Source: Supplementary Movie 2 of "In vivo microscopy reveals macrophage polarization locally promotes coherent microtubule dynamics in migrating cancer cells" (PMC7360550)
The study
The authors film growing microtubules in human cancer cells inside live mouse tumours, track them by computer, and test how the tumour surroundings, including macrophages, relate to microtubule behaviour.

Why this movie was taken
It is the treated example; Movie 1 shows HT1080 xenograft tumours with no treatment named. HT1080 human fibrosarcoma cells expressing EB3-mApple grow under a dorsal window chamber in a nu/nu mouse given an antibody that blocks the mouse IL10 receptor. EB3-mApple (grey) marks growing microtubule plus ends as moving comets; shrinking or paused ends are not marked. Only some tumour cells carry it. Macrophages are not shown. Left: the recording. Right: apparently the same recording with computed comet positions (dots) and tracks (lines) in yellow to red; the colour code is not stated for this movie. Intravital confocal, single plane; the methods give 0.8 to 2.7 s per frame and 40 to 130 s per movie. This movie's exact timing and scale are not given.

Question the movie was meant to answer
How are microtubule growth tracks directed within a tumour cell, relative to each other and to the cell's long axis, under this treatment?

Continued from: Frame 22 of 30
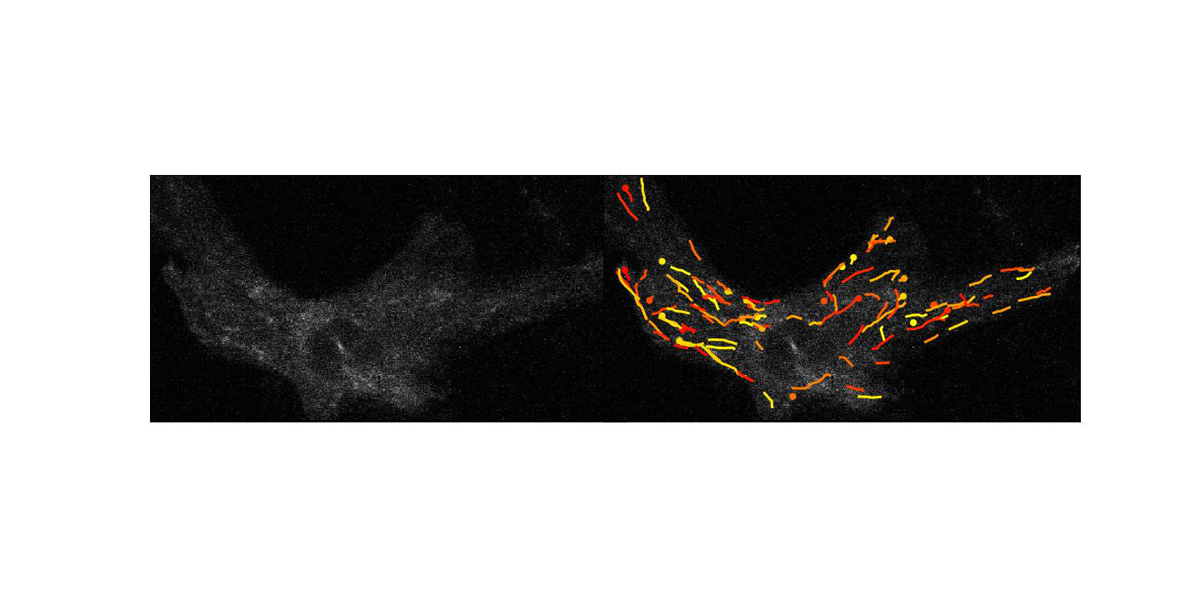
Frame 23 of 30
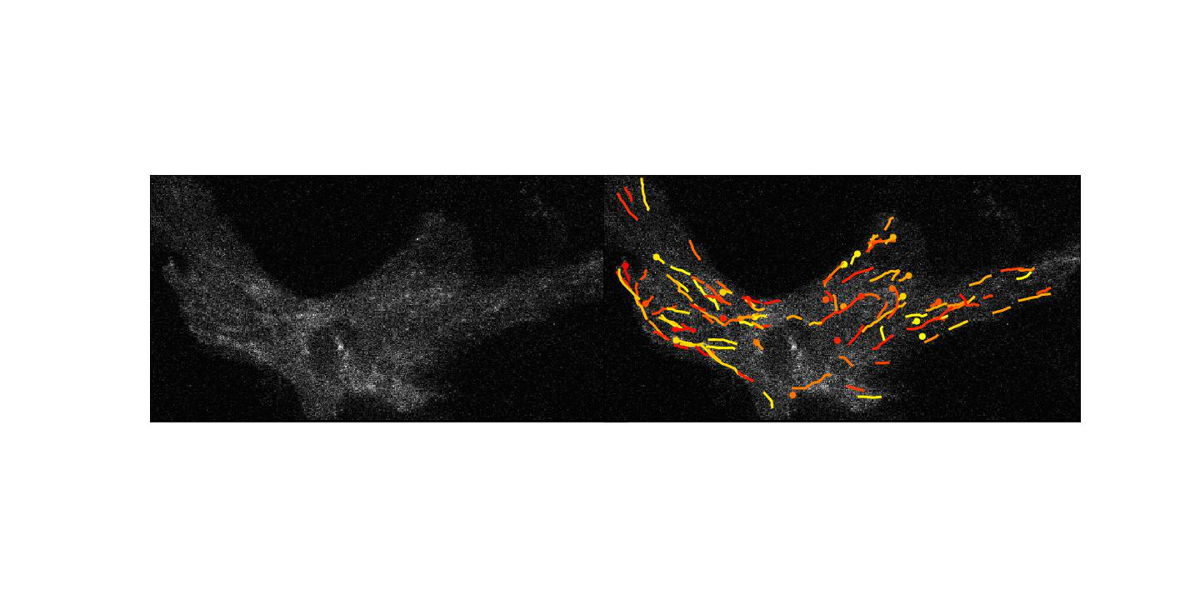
Microtubules keep growing outward in each arm. On the spur's concave side, the two ends lying one behind the other both step toward the tip. The newer one thus gains a readable direction that matches the route used earlier. Several lobe ends advance outward, and at least three ends in the extension's proximal part edge along its axis. One of these is the older end that has been advancing since before the far extension fell silent. The end in the short process below the nuclear region hardly moves, so it has probably paused or is growing slowly.

New ends appear beside the nuclear region and at the extension's base, still without paths, roughly balancing losses in the lobe and its upper arm. The picture brightens again as a whole, yet the far extension remains unmarked. Brightness therefore does not explain the gap, which leaves real loss of growth or a local focal shift.

In the spur, the end that started behind the crosswise one now takes a short step partly toward the tip. It never followed the crosswise path, so it is a second microtubule growing roughly along the arm, not a redirected one.

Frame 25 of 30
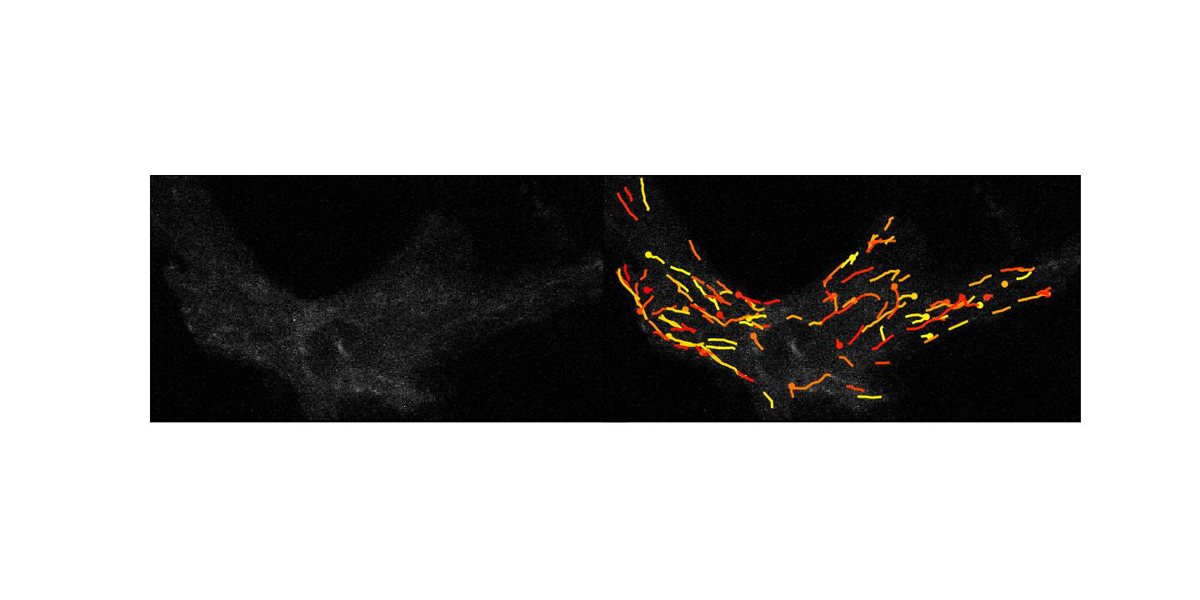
Growing ends are marked again far along the extension. About four ends appear in its middle and outer parts. The most distal, close to where the farthest earlier tracks stopped, comes first, and the others follow in the last step. They lie too far out for the proximal ends to have grown there, so local rescue along an existing bundle is again possible, as is entry into the focal plane. The whole picture dims sharply in the last step, including the space outside the cell and without becoming grainier. This is probably a change in display or gain rather than in EB3 or focus, and the first distal end was marked before it. Meanwhile proximal ends continue outward along the axis.

In the spur, the two following ends advance toward the tip, then the leading one vanishes short of it while the trailing one stays marked on the same route. The separate end farther out is lost before them, so its direction rests on one clear step. Lobe ends still creep outward, and a new one starts on the reused margin route.

In the short process below the nuclear region, the end that had paused now steps twice toward the nucleus at a typical growth rate. EB3 marks elongation only, so this is probably another inward-growing microtubule.

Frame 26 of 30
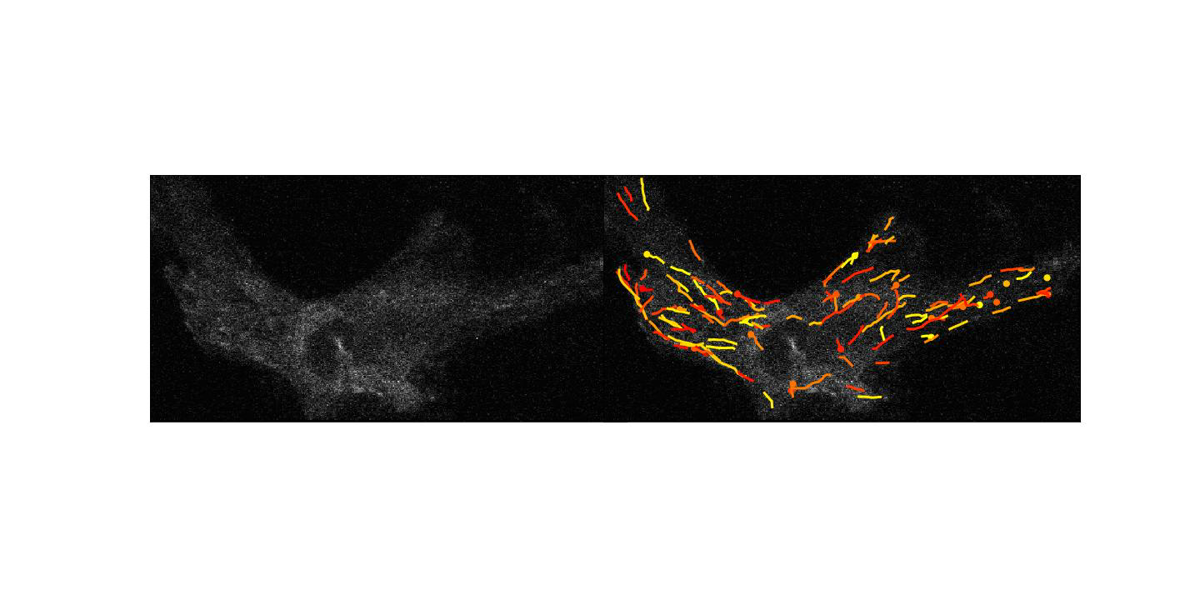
Microtubule growth is building up again in the outer extension. Most of the ends that reappeared there are still marked but have barely moved, and about two more join them, one beside the farthest tip. Their persistence after the picture's brightness recovers shows that they were not products of the dim frame, and favours local regrowth, probably rescue along an existing bundle. The newest ends have no path yet, so they add nothing to the case for alignment.

In the spur, the trailing end on the concave side takes another short step toward the tip and reaches the place where the leading end was lost. This is one microtubule following the route of another, the clearest case of reuse in this arm.

The lobe goes the other way, with several interior and margin ends disappearing although the picture is brighter, so dimness is a poor explanation there. Its upper-arm end still edges outward. The inward-growing end in the short lower process takes a third step toward the nucleus, so its reversed direction is now secure.

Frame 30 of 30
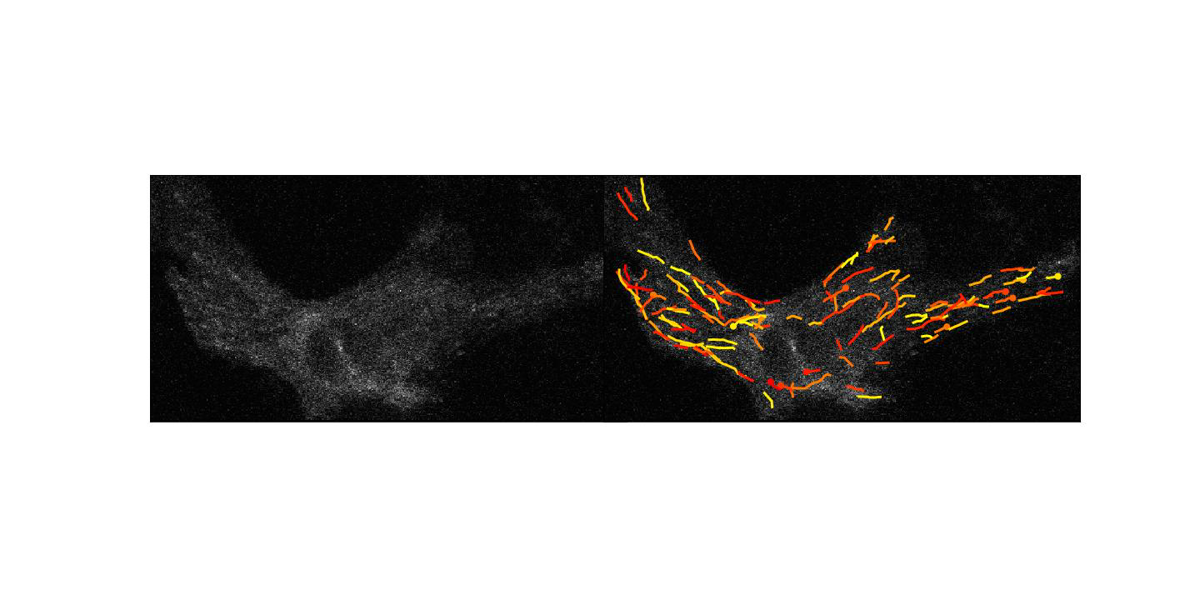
Microtubules in the extension resume clear outward growth, nearly parallel to its long axis. Three ends in its middle advance together step by step, as does one near the base. The two farthest ends also lengthen toward the tip, until one vanishes in the last step. The ends that had no path now have one, so regrowth restored the extension's earlier alignment, as expected if existing microtubules guide it.

The spur loses its marked end, although one at its base still grows toward it. The lobe keeps one end advancing near its outer margin and one or two at its base beside the bright patch. Much of this thinning is probably artificial: almost no new end is marked in the last three frames, as if only comets followed for about four frames are shown.

Below the nuclear region, two ends advance in file along the cell's lower edge, past the short process and toward the lobe. Nearby, one end steps toward the nuclear region, then stalls.

Growth therefore stays mostly outward and aligned within each arm, with local exceptions. Without an untreated comparison here, this movie cannot show what IL10-receptor blockade changes.

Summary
In this HT1080 cell, microtubules grow mainly outward from around the nucleus into a broad lobe, a short spur and a long extension. EB3-mApple marks their plus ends only while they elongate. Frame 1 shows positions without directions. By frames 5–7, outward tracks run in opposite directions on either side of the nuclear region, and several ends follow the lobe's margin. Individual growth is short-lived: many ends disappear around frame 8, and new ones appear by frame 10, several near the nucleus. The extension's proximal part refills by frame 15 and its distal part by frames 16–18. Four of its ends vanish together at frame 21; distal growth stays unmarked to frame 23, reappears at frames 24–25 and extends outward again by frame 30. The slow rise in marked ends to frame 5 and the thinning after frame 27 are probably tracking effects, because comets seen in only a few frames seem not to be shown. The cell outline changes little, so direction persists through turnover of individual ends, probably guided by cell shape or older polymer. Brightness flickers across the whole picture, outside the cell too, so it does not report EB3 changes.

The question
The movie answers partly. Of about 107 tracks long enough to measure, about 93 lead away from the bright patch beside the nucleus and 11 toward it. On a scale from 0 (random) to 1 (parallel), track alignment is about 0.94 in the extension, 0.8 in the spur and 0.6 in the lobe, where tracks fan out and curve along the margin, but only about 0.4 over the whole cell. Spur tracks run roughly 30° and lobe tracks roughly 50° off the extension's direction. Alignment is therefore local rather than uniform across the cell, with opposite polarities on either side of the nuclear region. In Movie 1, which names no treatment, the tracks score about 0.7 over a spindle-shaped cell. That difference may come simply from cell shape, so one cell of each cannot show whether IL10-receptor blockade changes alignment.

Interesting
Successive ends follow the same routes along the lobe margin (frames 7–25) and the spur's concave side (frames 21–27), which could mean guidance by cortex or older microtubules. I am fairly confident of the repeated paths, but not their cause. Imaging tubulin and actin alongside EB3, then acutely perturbing actin, would help separate these.

Distal extension ends appear too far out to have grown there from the marked proximal ends (frames 16 and 24–25), suggesting local rescue. Confidence is moderate to low, because ends entering the focal plane could look the same. Fast z-stacks with labelled tubulin would distinguish them, and CLASP depletion would test one rescue mechanism.

Some ends in the lower processes grow inward (frames 5–8, 11–14 and 23–26), possibly from peripheral minus ends or microtubules that have turned back. The direction is fairly secure, the origin a guess. Labelling centrosome, Golgi and the minus-end protein CAMSAP2, or regrowth after nocodazole washout, could locate their source.

